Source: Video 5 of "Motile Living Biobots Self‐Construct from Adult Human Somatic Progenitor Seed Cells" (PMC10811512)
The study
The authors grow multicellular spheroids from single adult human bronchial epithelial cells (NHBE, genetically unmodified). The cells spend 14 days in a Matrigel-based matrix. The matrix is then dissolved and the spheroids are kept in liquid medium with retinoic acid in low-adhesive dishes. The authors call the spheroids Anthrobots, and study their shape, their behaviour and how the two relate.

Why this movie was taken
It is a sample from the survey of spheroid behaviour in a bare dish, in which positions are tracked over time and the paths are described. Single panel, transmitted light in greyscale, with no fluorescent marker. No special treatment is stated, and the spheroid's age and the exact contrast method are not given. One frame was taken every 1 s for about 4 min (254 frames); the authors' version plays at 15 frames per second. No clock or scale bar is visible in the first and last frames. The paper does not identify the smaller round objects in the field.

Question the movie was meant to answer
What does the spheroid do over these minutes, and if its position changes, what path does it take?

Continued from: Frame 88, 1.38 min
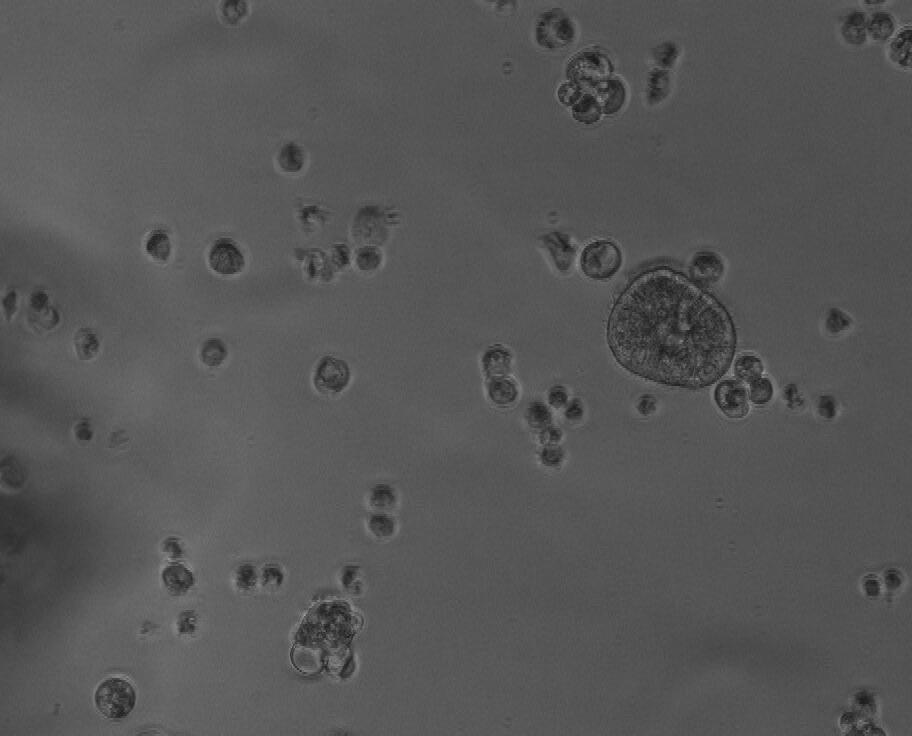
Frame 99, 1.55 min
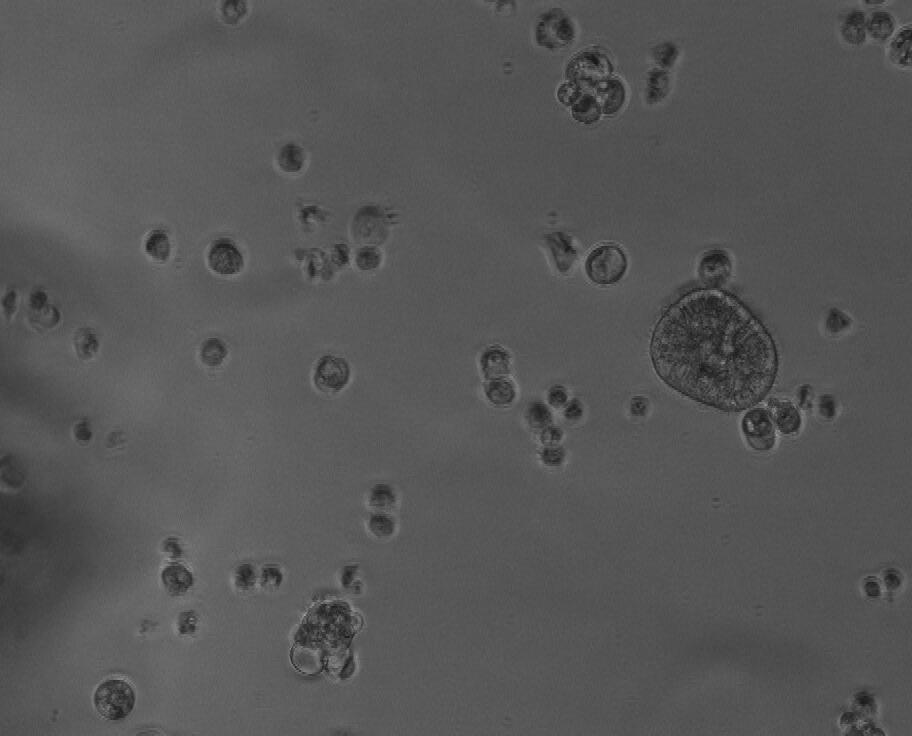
The Anthrobot works free of its slowdown while still turning toward its flattened side. It advances a little over a third of its diameter in about 10 s, slowly for the first 2 s and faster afterward, and its margin rotates roughly another 10° in the same direction. Recovery with a load still in front again argues against a lasting loss of ciliary thrust.

The push now rearranges the cluster. Its cells move forward and outward around the flattened shoulder, and the inner cell disappears between or beneath the other two, so the cluster probably tumbles out of plane. Its persistent off-centre drag could sustain the turn, although uneven beating remains possible. The loose body ahead shifts forward.

At the opposite shoulder, the second body is finally shed, barely moving while the epithelium slides past. The small body by the flattened flank moves rearward mainly in the first 2 s, then nearly stops as the swimmer leaves, as expected if the flow driving it is local to the ciliated surface.

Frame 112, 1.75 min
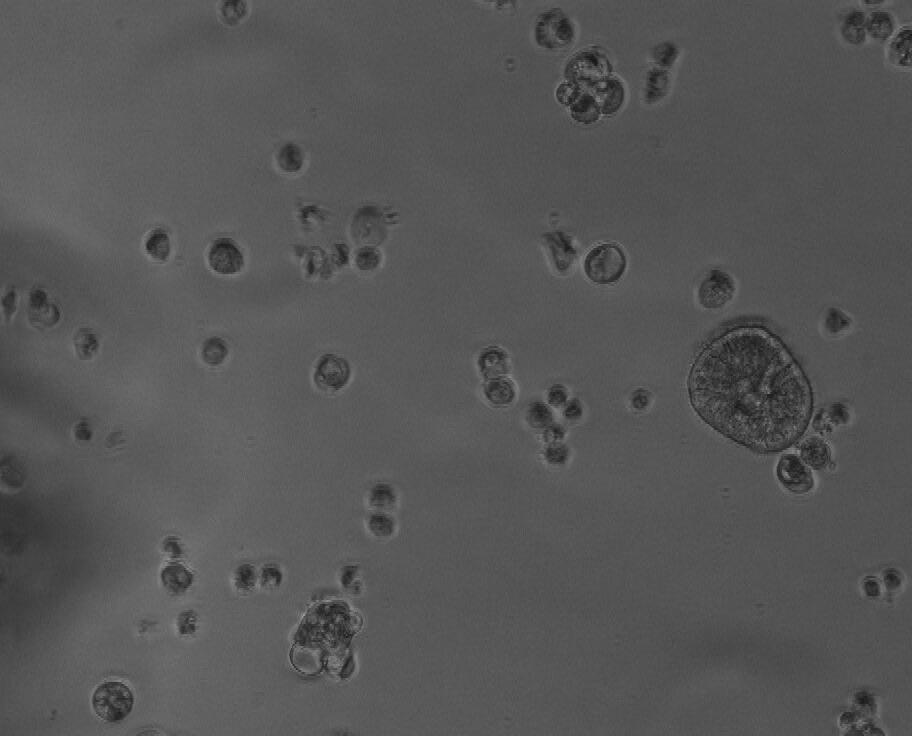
The Anthrobot starts at a good pace, then slows to roughly half speed as its load grows, covering a little over 40% of its diameter in 12 s. Half of that comes in the first 4 s. The slowdown begins as a small pair of bodies, still until then, starts to move at the shoulder opposite the flattened side. The cluster keeps pace in front throughout, so added drag again explains the timing better than failing ciliary thrust, although weaker beating is not excluded.

Its path now bends further toward the flattened side, by about 20° on average. The body turns the same way by about 8°, all of it after the slowdown begins. The path thus bends more than the body, so the newly loaded pair probably also pushes the swimmer sideways. The cluster pivots as it is pushed.

At the rear, the recently shed body follows for about 4 s, then slows as the gap widens, as expected of fluid filling a local wake. A dark fringe now stands out on the exposed margin there, probably cilia, though out-of-focus surface could contribute.

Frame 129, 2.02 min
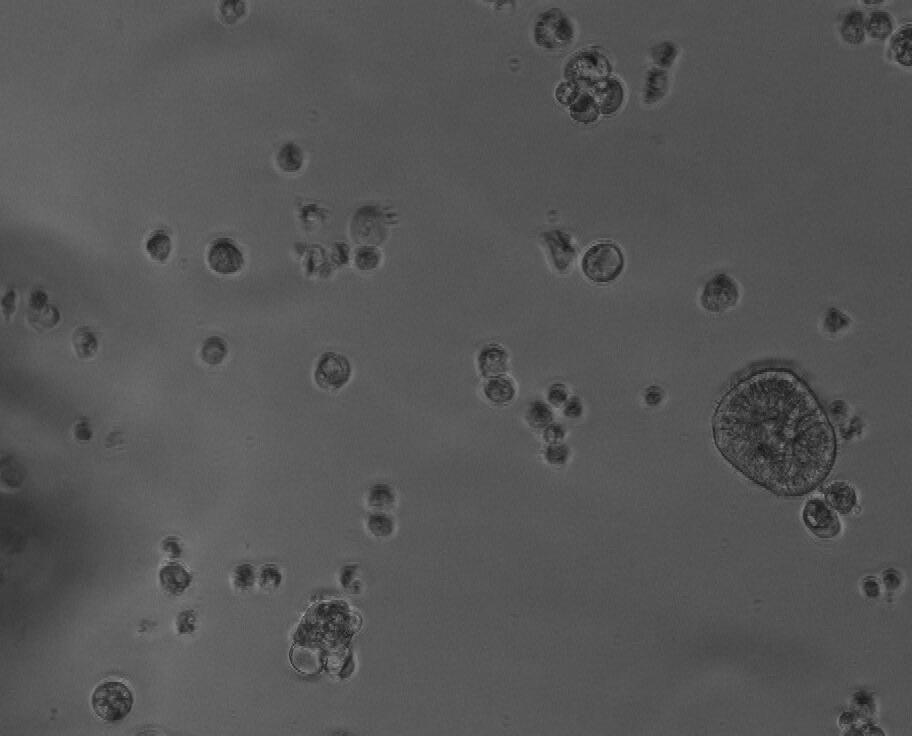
The Anthrobot falters and almost stops, and this time a growing load does not explain it well. It gains about 40% of its diameter in 16 s, more than a third of that in the first 3 s. It then slows, partly recovers, and barely advances in the last 4 to 5 s. The cluster ahead keeps its arrangement and slows with it, with no new obstacle visible. This weakens my earlier preference for added drag alone. Friction with the dish, a snagged cluster, or reduced or redirected thrust are all possible.

The body does not freeze while it is nearly stopped. It first swings about 8° away from its flattened side, then during the near-stall pivots back by about as much, almost on the spot. Some turning force is therefore still acting, as expected if beating cilia push against a load caught off-centre.

Complete ciliary arrest seems unlikely for a second reason: a small body off the flattened flank drifts slowly inward, even while the spheroid nearly stalls, so cilia probably still draw fluid.

At the opposite shoulder the loose pair pivots, its inner body swinging forward and then outward as the epithelium passes. The path bends back toward that side, as expected if the pair had been deflecting it.

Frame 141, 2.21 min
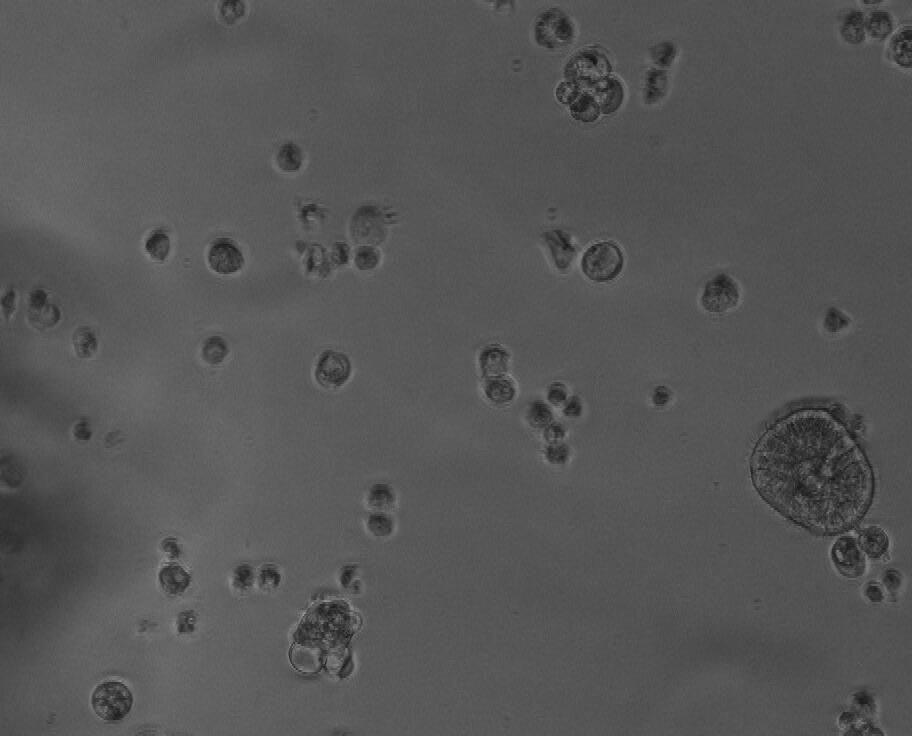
The Anthrobot recovers from its near-stall at once, so its ciliary thrust had not been lost for good. It covers a little over 40% of its diameter in about 11 s, at a fairly even pace except for one brief falter about 8 s in. The cluster slows and resumes with it, and no new obstacle is visible at that moment. Intermittent friction with the dish or a brief thrust change therefore fits better than added drag alone.

The path begins across the front, then bends 15–20° toward the flattened side, with little body rotation. The cluster pivots by a similar angle as it is pushed, so its shifting drag may steer the swimmer, although uneven beating could too. At the end, the nearer body of a pair ahead just begins to shift.

The opposite-shoulder pair stays nearly fixed as the epithelium slides past, with its inner body partly overlapped, probably at another depth. The small body off the flattened flank drifts inward ever more slowly, as expected of flow local to the swimmer. The trailing fringe, probably ciliary, persists.

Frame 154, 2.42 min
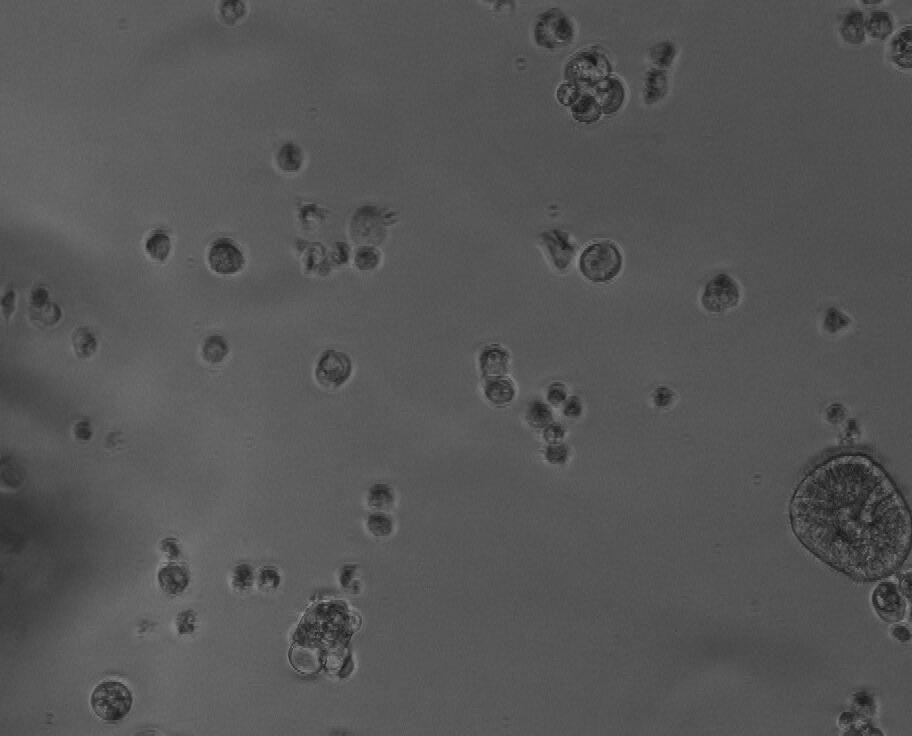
The Anthrobot keeps swimming on a nearly straight course, covering about half its diameter in about 12.5 s. Its pace is fairly even until roughly the last 2 s, when it drops by about half. The pale interior and flattened side hold their orientation, so the turning that accompanied earlier bends is absent.

The push now passes through the cluster to the pair ahead, which first lags, then matches the swimmer's pace. The extra load alone may not explain the late slowing, because full pace persists for several seconds after the pair is moving. Dish friction, weaker thrust or an obstacle beyond the field edge, which now cuts off part of the front, remain possible.

Behind the flattened flank, a tiny speck is drawn inward and forward at roughly a third of the swimmer's pace, while the larger body farther away barely moves. Fluid is probably refilling the space the spheroid leaves. The pair at the opposite shoulder is left behind, its outer body shifting slightly into the wake, suggesting no lasting adhesion.

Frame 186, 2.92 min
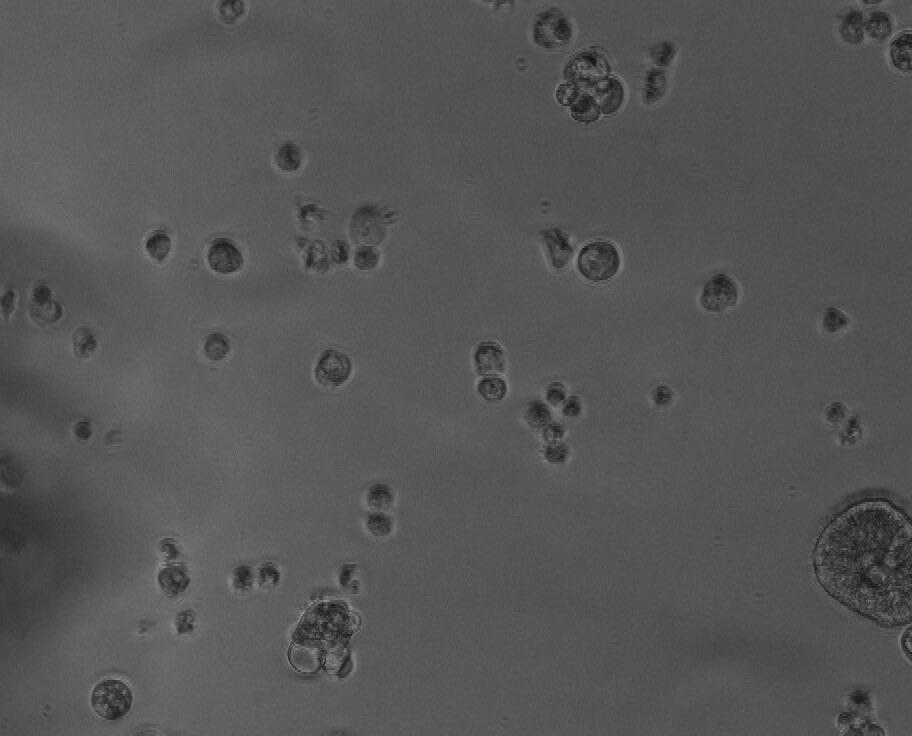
The Anthrobot enters its longest stall so far. It advances about a third of its diameter in the first 10 s, bending toward its flattened side, slows over the next 5 s, then makes almost no forward progress for the remaining 15 s. The loaded cluster stalls with it, but whatever stands ahead is beyond the field edge, so an obstacle there is a plausible cause. Dish friction or weaker, redirected ciliary thrust could also do it.

For the first half of the stall the epithelium is almost motionless. It then creeps sideways toward its flattened side and turns about 8° the opposite way, while the visible cluster body hardly moves. It may be pivoting around a blocked load, with some net force still acting on it.

A tiny speck behind the spheroid follows it while it swims. When the swimmer stalls, the speck slows to about a third of its pace but keeps creeping toward the halted body, while another speck farther back stays put. The spheroid is no longer pulling a wake, so cilia are probably still drawing fluid, which favours a blocked swimmer over arrested beating. The trailing fringe remains, as expected of cilia.

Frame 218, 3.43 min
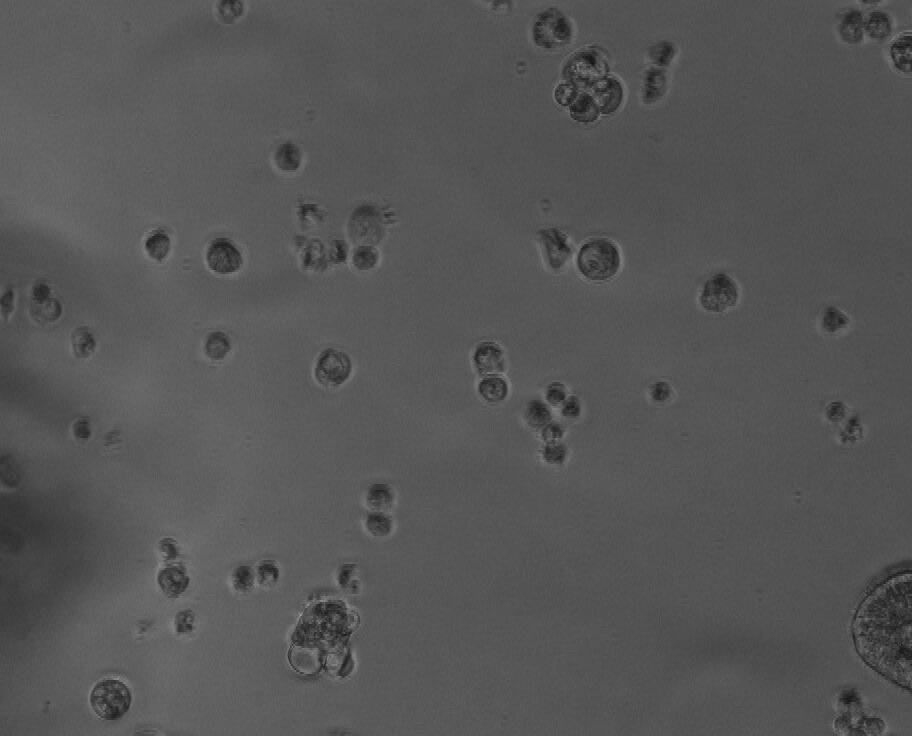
The Anthrobot breaks out of its stall at the start of this interval, so its thrust was still available. It covers roughly half a diameter in the first 20 s, at about half its usual pace, then creeps almost to a halt for the last 10 s. The cluster leaves the field early on, so the load must have given way, but its later drag cannot be judged.

The new slowdown comes as the hidden front nears another group of cells. The group's uppermost cell shifts outward and slightly rearward mainly during those last seconds, across a visible gap. Flank cilia probably still drive fluid there, in line with the inflow seen during the stall, though contact out of view could also move the cell. Obstruction or dish friction therefore seems likelier than ciliary arrest.

A speck behind the spheroid again follows for a while, then stops. The visible margin and interior show little spin, and the trailing fringe, probably cilia, remains.

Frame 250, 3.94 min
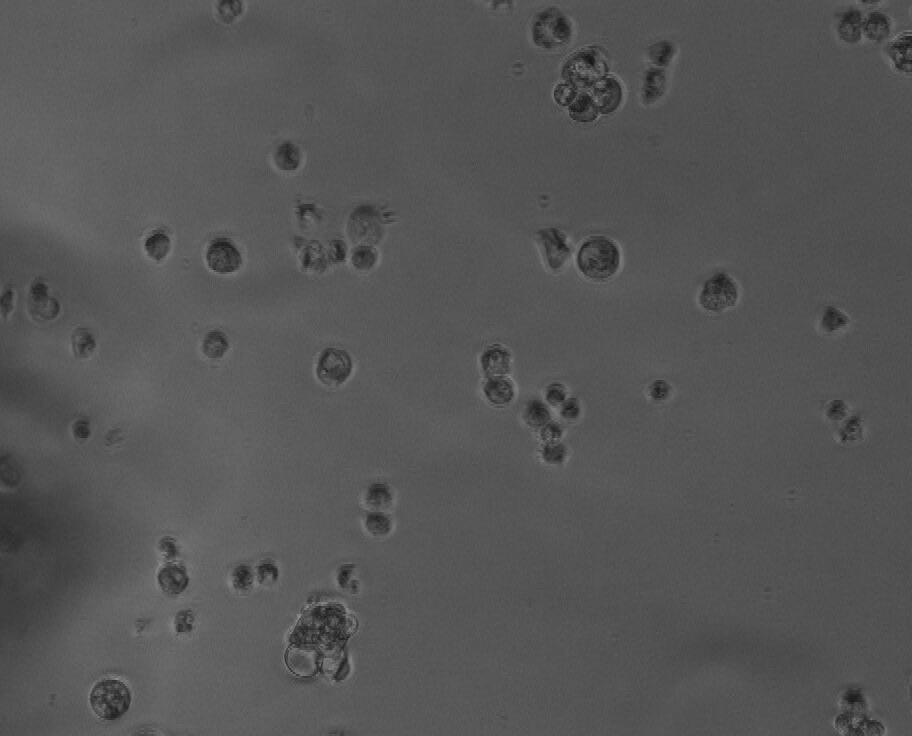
The Anthrobot swims out of view after one more pause. It stays stalled for about 5 s, then sets off diagonally past the nearby cell group, briefly reaching nearly its usual pace, and continues at less than half that pace until its last visible margin leaves the field. Repeated recovery argues against lasting ciliary arrest. The group's uppermost cell is first nudged slightly farther outward, then drawn back by about 4% of a spheroid diameter as the rear passes, as expected of fluid entering the wake. Its small displacement gives no sign that it blocked the swimmer; dish friction, a hidden obstacle or fluctuating thrust remain possible. The trailing fringe persists while the margin is visible.

A speck close behind drifts slightly forward after the restart, also fitting wake inflow. A distant loose pair hops forward during the stall while adjacent cells stay still, so bulk flow is unlikely, and its cause is unclear. One loose body bears hair-like projections, possibly cilia on a shed airway cell.

Overall, the spheroid crosses the field on a gently curving, sometimes interrupted path. Its body turned once, by about 40°, and otherwise only rocked by several degrees, consistent with broadly balanced ciliary thrust perturbed by its surroundings.

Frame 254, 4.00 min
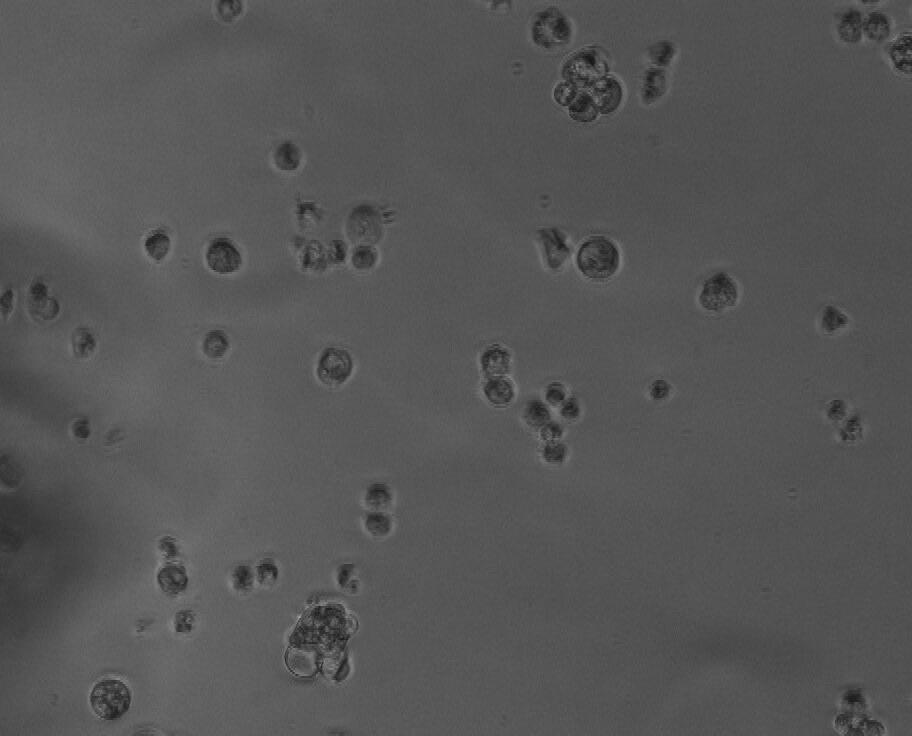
With the Anthrobot out of view, the remaining cells and clusters do not visibly move over these last 4 s, and the loose groups keep their arrangement. This stillness acts as a control. The medium has no detectable bulk flow here, and the bodies have probably settled on the dish, with no sign of swimming on their own. It supports reading the earlier displacements near the spheroid as local effects of its passage, through pushing, wake inflow and probably ciliary flow, although the lone hop of a distant pair stays unexplained.

The hair-like projections on one loose body hold nearly the same shape, and the body stays in place. If they are cilia, they may be inactive or beating too little to show at one frame per second, so this neither confirms nor excludes a shed ciliated cell. Whether the spheroid kept swimming after it left cannot be told.

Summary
The Anthrobot is an airway epithelium that probably swims by beating cilia on its outer surface; the authors' high-speed movie of another Anthrobot shows patches of moving cilia there. With negligible inertia, its speed reflects ciliary thrust against drag and friction. Until about 0.25 min it advanced evenly, a third of a diameter every 6 s, while distant cells stayed still. It then pushed loose cells ahead, losing about a quarter of its pace at the first one, and shed them around its shoulders. It slowed near 0.6 min and faltered near 1.1 min. From about 1.05 to 1.75 min, while pushing an off-centre cluster, its body turned about 40° toward its flattened side; before and after, it only rocked by several degrees. Its interior stayed recognisable throughout, so it did not visibly roll over. It nearly stopped around 2.0 min, stalled at about 2.7–2.9 min and again near 3.4 min, recovering each time, and left the field by about 3.9 min. The remaining cells then lay still.

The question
The spheroid changes position by swimming. It follows a nearly straight path until about 1.3 min, then bends toward its flattened side by roughly 40–50°, and continues on a gently curving, interrupted course out of the field. Its net displacement is about 90% of the distance travelled, which fits the authors' description of a sample linear mover. It never circles or spins continuously. The frames at 0.00, 0.63 and 1.20 min show the straight part, 2.21 min shows the bend, and 4.00 min shows the empty field. The movie answers clearly what the visible path is. It answers only partly why it bends and pauses, because cilia are unresolved, obstacles intervene, and the front is hidden late. One spheroid over four minutes cannot establish a habitual path type.

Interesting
1. Cells beside the flattened flank moved rearward, while those in front were pushed ahead, often across a thin gap, and later shed. The outer surface probably drives fluid backward and holds little adhesion. I am fairly confident of the movements, less so of the cause. Tracer beads with high-speed ciliary imaging, before and after dynein inhibition, would test it.

2. Swimming stopped and restarted several times, not always with a visible new obstacle. During two stops the body still pivoted and small bodies nearby kept creeping toward it, so cilia were probably still beating against something that held the spheroid. Dish friction and hidden obstacles are therefore likelier than arrest, but fluctuating thrust is not excluded. Recording beat frequency while tracking in a cleared, non-stick dish would separate them.

3. The flattened side stayed on the same flank, and body and path bent by similar amounts, the body turning first and the path following several seconds later. The thrust axis may therefore be fixed in the body by ciliary arrangement, with the cluster's drag turning the body and so its course. My confidence is moderate. Tracking free swimmers, then mapping their cilia by immunostaining, would test this.

